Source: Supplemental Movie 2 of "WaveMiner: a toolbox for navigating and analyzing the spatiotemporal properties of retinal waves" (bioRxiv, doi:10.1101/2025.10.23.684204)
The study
The authors built software that picks out individual retinal waves (spontaneous activity spreading across the retinal ganglion cell layer before eye opening) and measures them. Isolated mouse retinas were mounted with ganglion cells touching a high-density microelectrode array, which recorded action potentials.

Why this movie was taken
It is an example recording from a postnatal day 9 retina, before and after wave detection; probably C57BL/6J, with no drug mentioned. Top ("raw data"): activity reconstructed from recorded spikes; the colour scale is not given, but dark blue appears to be the background and yellow the high end. Middle ("wave data"): output after filtering out tonic firing and grouping active voxels connected in space and time; each colour is a different wave ID, black is unassigned. Bottom: total spikes across the retina over time, axis 0 to about 3600, units not printed. The analysis uses 1 s frames, so these are probably seconds. One pixel is 87.5 µm (electrode spacing). Retinal orientation is not labelled.

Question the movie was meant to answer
How is spontaneous activity arranged in space and time, and how does the detected-wave output compare with the raw recording?

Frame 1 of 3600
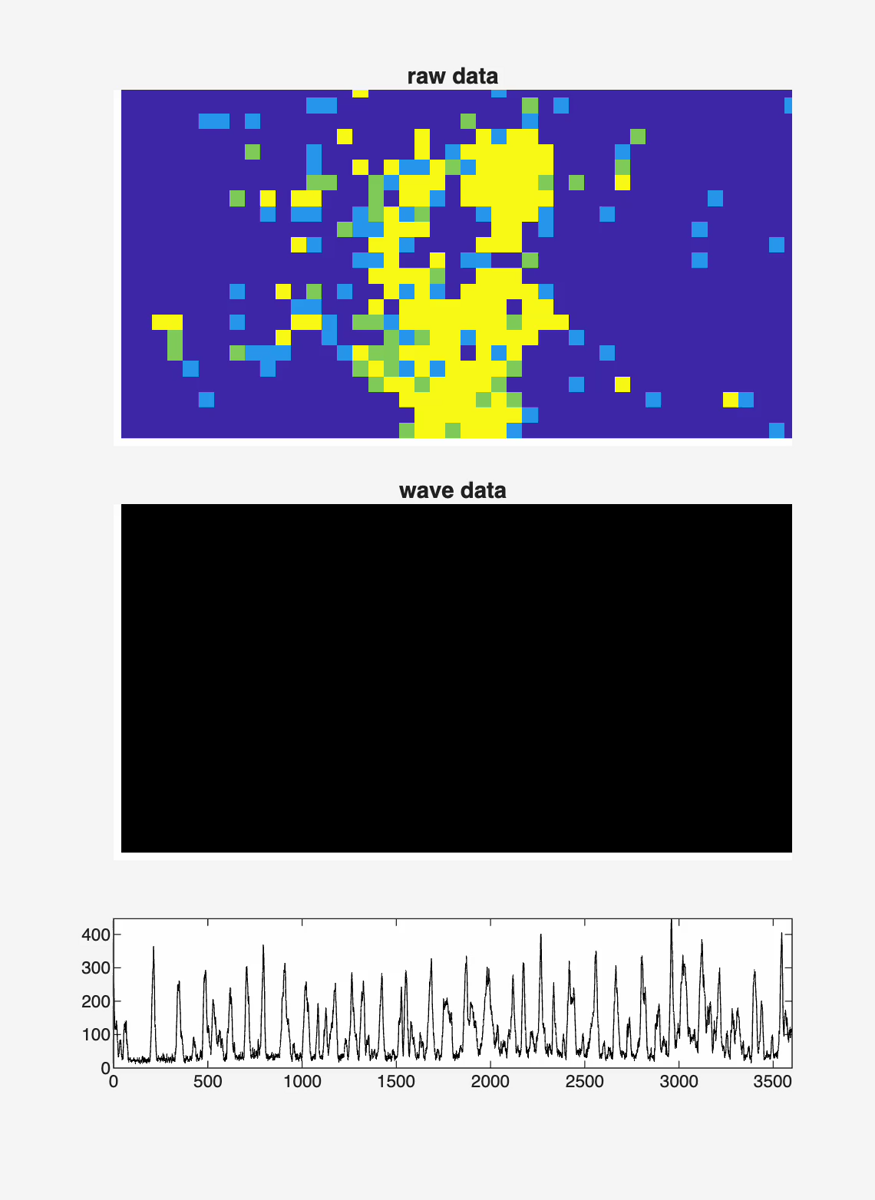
Ganglion cells, the retina's output neurons, are already firing together in a band about 1 mm wide that crosses most of the array's short axis, so the recording begins with a wave under way. Most retina on either side is quiet, apart from scattered sites that could be tonic firing or isolated bursts. The band's ragged, weaker flank may be recruiting or falling silent; one frame cannot give its direction. Its largest gap surrounds a spot about 0.3 mm across where no wave is ever detected, probably the optic nerve head. Never-recruited wedges between four lobes look like the cuts that flatten the eyecup. Smaller gaps could be silent cells or poor contact.

In other work, early postnatal waves arise when starburst amacrine cells depolarize spontaneously, excite one another and nearby ganglion cells through acetylcholine, then enter a long afterhyperpolarization that limits re-invasion. Bipolar-cell glutamate takes over around P10 (PMC4861735), and glutamate blockers already abolished starburst depolarizations in mouse retinas recorded from P8 (PMC7759856). This P9 retina sits near that handover, but spikes alone cannot identify the transmitter. Such correlated firing helps refine visual projections before eye opening.

The full-hour trace shows dozens of irregular population bursts, often a minute or two apart, above a low, persistent baseline. The movie asks how these divide into separate waves. The detector assigns none here despite the obvious activity, perhaps because this wave's onset was not captured.

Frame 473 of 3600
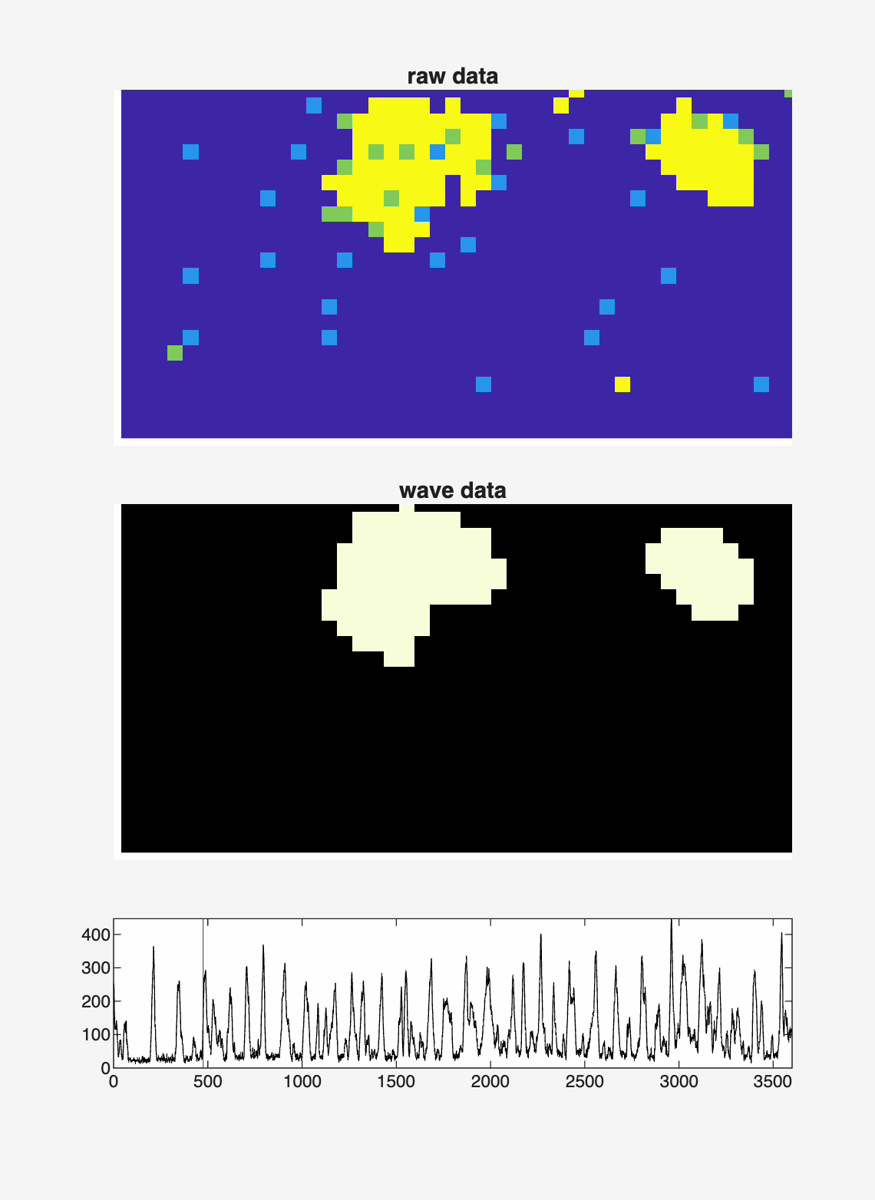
Ganglion cells have begun another population burst after returning to near-silence. The opening wave travelled toward one end of the retina and was gone by about 25 s. Small local waves followed it, then large bursts near 210 and 345 s, separated by a low baseline. Now, on the rising limb of a burst that will peak near 490 s, two compact groups are firing, roughly 1 mm and 0.6 mm across, with nearly 1 mm between them. They lie in neighbouring petals of the flattened retina, so part of that gap is probably the cut between petals; the rest may be refractory or simply not yet recruited.

The detector gives both groups the same wave ID, so they are probably linked at another moment. Two initiation sites could merge later, or one wave could already have split. One frame cannot distinguish these.

The detector fills weak sites inside each group and discards scattered spikes. One isolated site far from both groups has fired strongly at every sampled moment, quiet periods included. It is probably a tonically active cell, firing independently of the waves, and the filter removes it. It lies at the margin of a cut, so a damaged cell or a noisy electrode is also possible.

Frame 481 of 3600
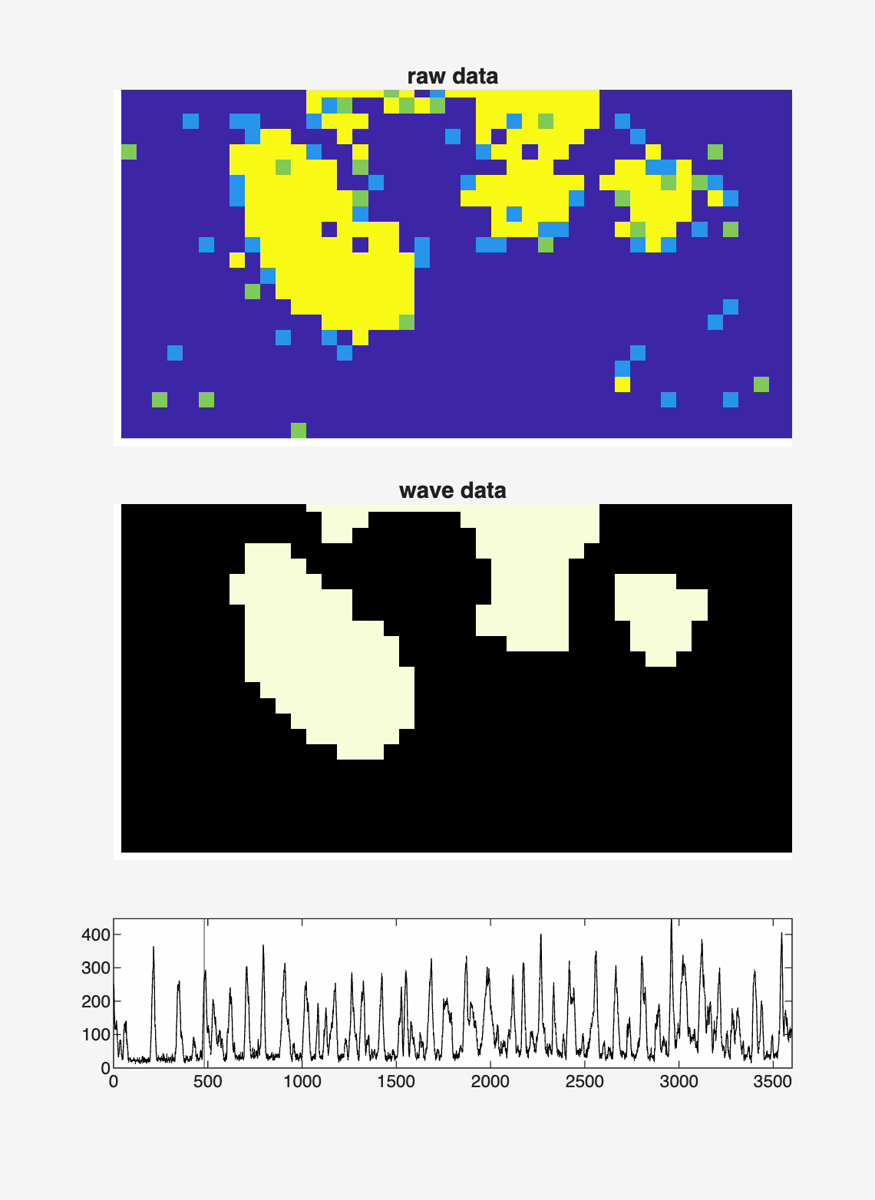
Ganglion cells that led this burst have largely stopped firing while their neighbours take over, so the wave is travelling outward in two directions. The middle of the larger group is now mostly quiet. Firing has moved about 0.5 mm to either side and deeper into the array, forming two limbs. A thin strip along the array's edge trails from one limb and stops a few electrodes short of the other; it spans the whole width of a petal that continues off the array. Because the maps compared are about 6 s apart, the fronts move at roughly 85 µm/s. This pattern of active front and silent wake fits spreading excitation followed by afterhyperpolarization, although spikes do not show that mechanism directly. Part of the quiet centre is the probable optic nerve head, which would be silent anyway.

The smaller group has shifted about 0.3 mm toward the nearer limb, leaving only a few electrode spacings between them. That approach favours separate origins converging over one wave having split, but a link beyond the array cannot be excluded. All the pieces keep one wave ID, so a future meeting could explain the shared label. The tonic site keeps firing and is still filtered out.

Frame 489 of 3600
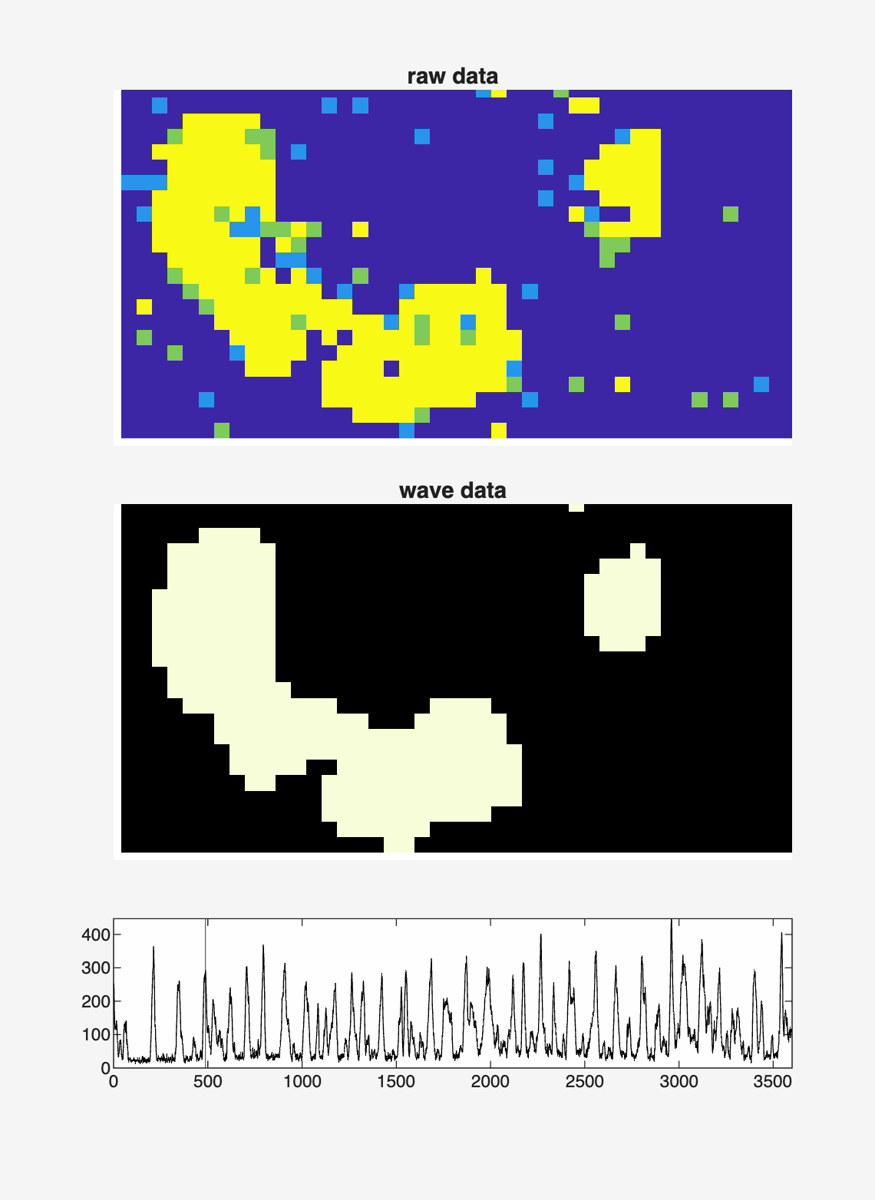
The ganglion cells keep handing activity outward to quiet neighbours, so the wave has widened into a broad arc around the retina it has already used. One limb's front has advanced roughly 0.4 mm toward the outer rim of one petal and about 0.6 mm into the next petal, reaching the opposite long edge of the array, while its former interior is silent. Cells in that wake are probably still hyperpolarized and hard to re-excite. The advance took about 6 s, so the fronts keep moving at roughly 70–100 µm/s.

The other limb and the small group have probably collided. The corridor between them, at the base of the cut separating their petals, now fires as one compact patch, with quiet retina where each was active before. Two fronts meeting with refractory tissue behind both would have little left to recruit. This strengthens the case for separate origins that merge and explains the shared ID, although the moment of contact is not shown.

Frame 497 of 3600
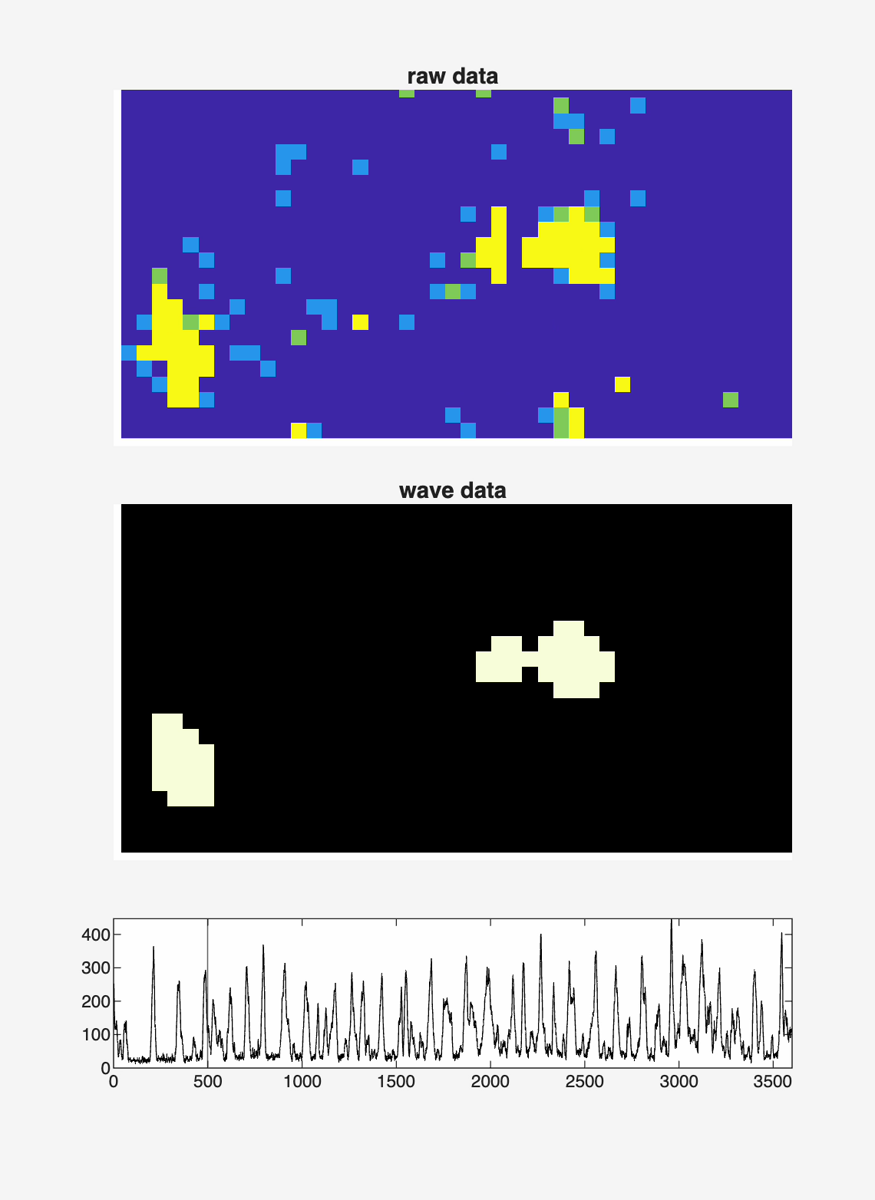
The wave is shrinking as its fronts run out of retina they can excite, and the population spike count is falling from its peak near 490 s. The broad arc has broken up. Its near limb has shrunk to a cluster about 0.4 by 0.5 mm close to the outer rim of its petal, where the retina itself probably ends. The part that reached the array's long edge briefly fired along that edge and then fell almost silent, so it probably continued into unrecorded retina. The array therefore probably underestimates this wave's extent.

The presumed collision patch has gone silent with no front emerging beyond it, as expected if both fronts met refractory cells. A narrow prong from the arc instead advanced into quiet retina beside the probable optic nerve head. Its successor, about 0.8 mm long, is still moving toward the opposite petal, so the wave persists wherever an excitable gap remains.

The detector keeps one ID throughout, bridges a silent gap in that cluster, and drops the weak edge remnants. The tonic site still fires and remains filtered out.

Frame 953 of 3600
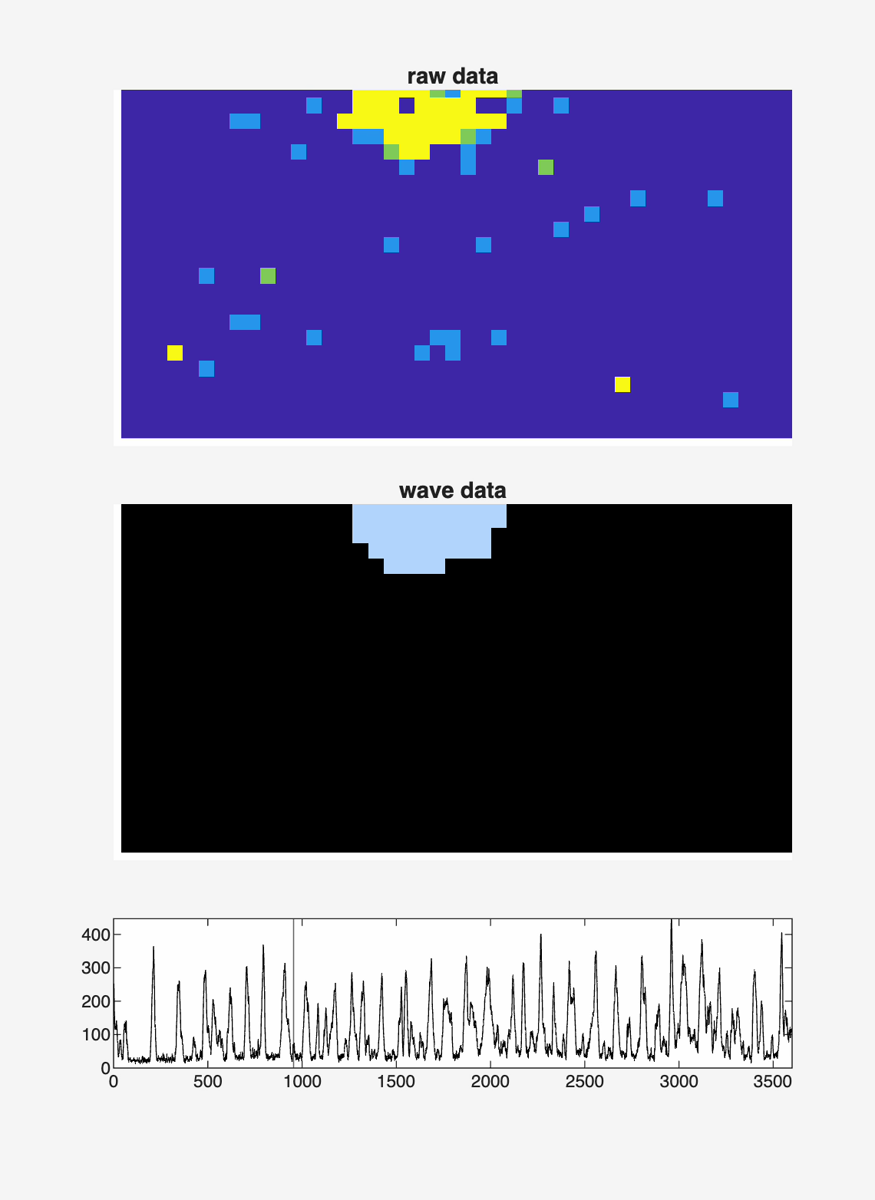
The ganglion cell network has cycled through several bursts and recoveries, and a new wave is now firing locally. It is compact, about 1 mm by 0.4 mm, and cut off by the array's long edge, so it could have started there or entered from unrecorded retina. The total count is only about twice its quiet level, so large population peaks alone would miss it.

In between, the earlier wave's moving cluster crossed the opposite petal and ended at its rim near 511 s. Within seconds, around 517 s, another wave began in retina that had fired about 36 s earlier. It opened into a ring, broke into pieces, and by 547–553 s one piece had returned through its own starting area, about 30 s after the first pass. That piece then crossed the retina, ending near 583 s. Cells thus regained excitability within about half a minute. At the largest burst of this interval, near 790 s, a compact patch also opened outward, leaving four separated regions firing near 801 s.

The detector therefore keeps one ID through a return visit lasting over a minute, and across fragments that mostly trace to one expanding patch. It also dropped a sparse cluster near the short edge around 725 s, the fading tail of a large wave. The tonic site fires throughout and stays excluded.

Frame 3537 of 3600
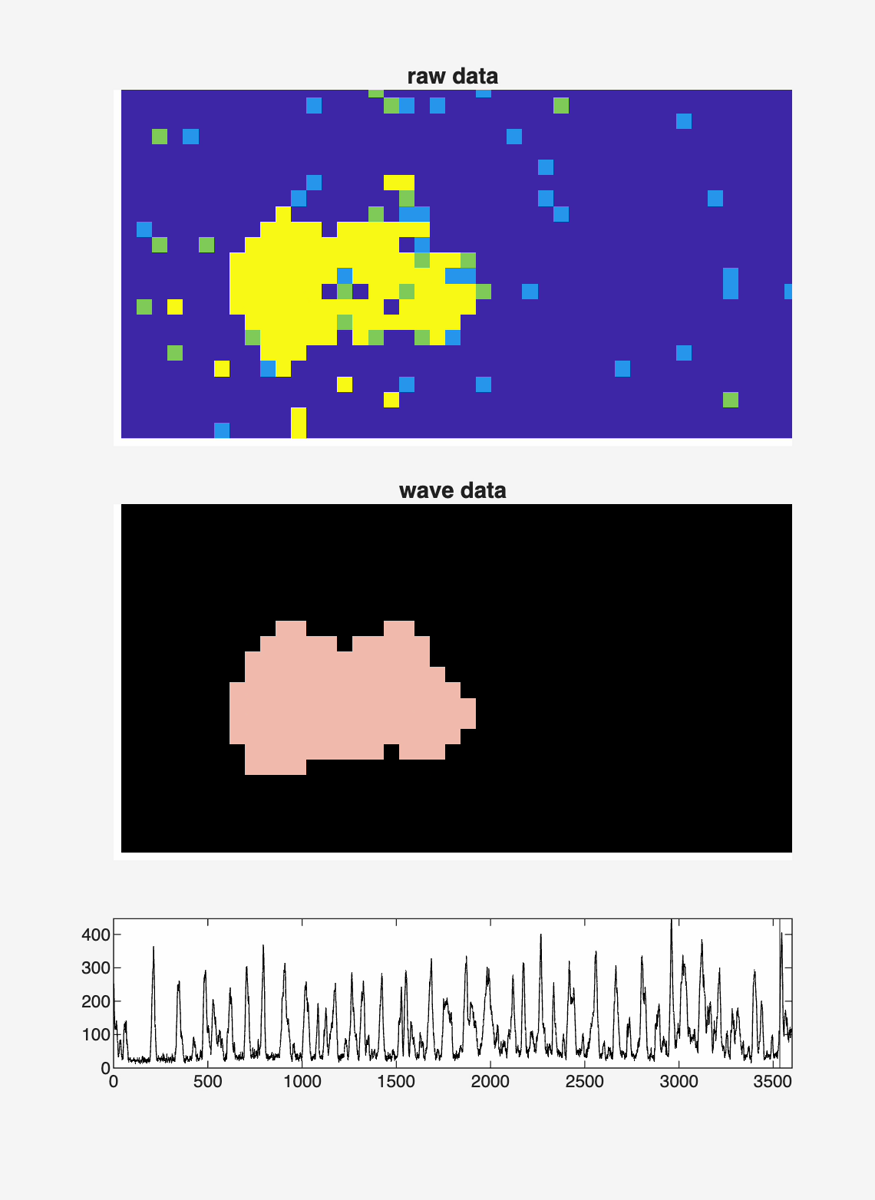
Ganglion cells have started another large population burst, this time from within the recorded retina. The active patch is about 1.4 by 0.9 mm, with quiet tissue around it, and the spike count is still climbing toward a peak of about 400 near 3545 s. Unlike the wave at frame 953, this one probably began on the array. A sparse cluster about 0.8 mm wide fired just beyond the probable optic nerve head some 6 s earlier and is now quiet. The detector gave it another ID, but it could have helped trigger this patch. A few weak or silent sites near the patch's middle could be the first cells entering afterhyperpolarization, or simply poor contacts.

Over the unseen 43 minutes, the trace shows the network cycling dozens more times. Quiet gaps became rarer: the detector finds a wave in 43% of maps in the first 10 minutes and about 60% between 40 and 50 minutes, so waves probably overlap more or recur sooner. Slow drift of the isolated tissue could also contribute.

The detector fills the weak interior and excludes strong sites just outside, possibly early recruits. The main "tonic" site fired strongly in nearly every map for about 25 minutes, then in about a third, and in only about a tenth by the last 20 minutes. Its firing therefore faded rather than stayed tonic, through a change in the cell or in its contact.

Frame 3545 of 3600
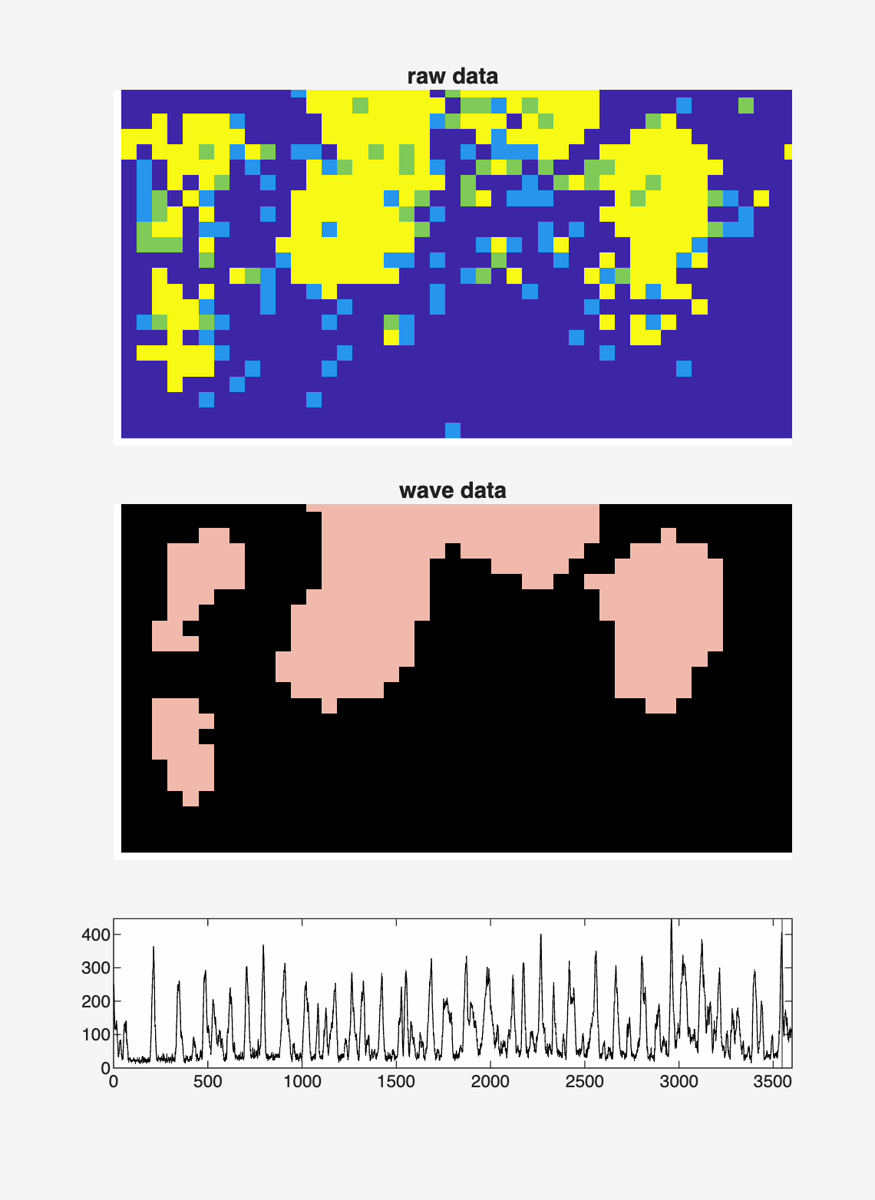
The ganglion cells that started this burst fell silent as activity spread outward, yet some have already fired again. The original patch hollowed out into a limb on one side and a horseshoe-shaped front on the other, their edges displaced about 0.5 and 0.8 mm. The horseshoe passed around the probable optic nerve head, which accounts for part of its silent centre, and swept over the cluster that had fired about 12 s earlier, re-exciting most of its sites. The far front then advanced another 0.6 mm or so, while the near limb shrank to two remnants and the horseshoe's lower side died out. Because some weak central sites now fire strongly, poor contacts are a less likely explanation for them at frame 3537.

A new limb reaches from one long edge back into the initiation area, overlapping retina that had gone quiet. Afterhyperpolarization therefore did not block re-invasion there for more than about 12 s. That is shorter than the roughly 30 s absolute refractory period of a cholinergic wave model (PMC4256014). The facing tips may have curled into recovering tissue, excitation may have returned from the petal that runs off the array, or different nearby cells may be firing.

The spike count is near its roughly 400 peak. One ID spans both passes, so a single detected wave can include repeat firing.

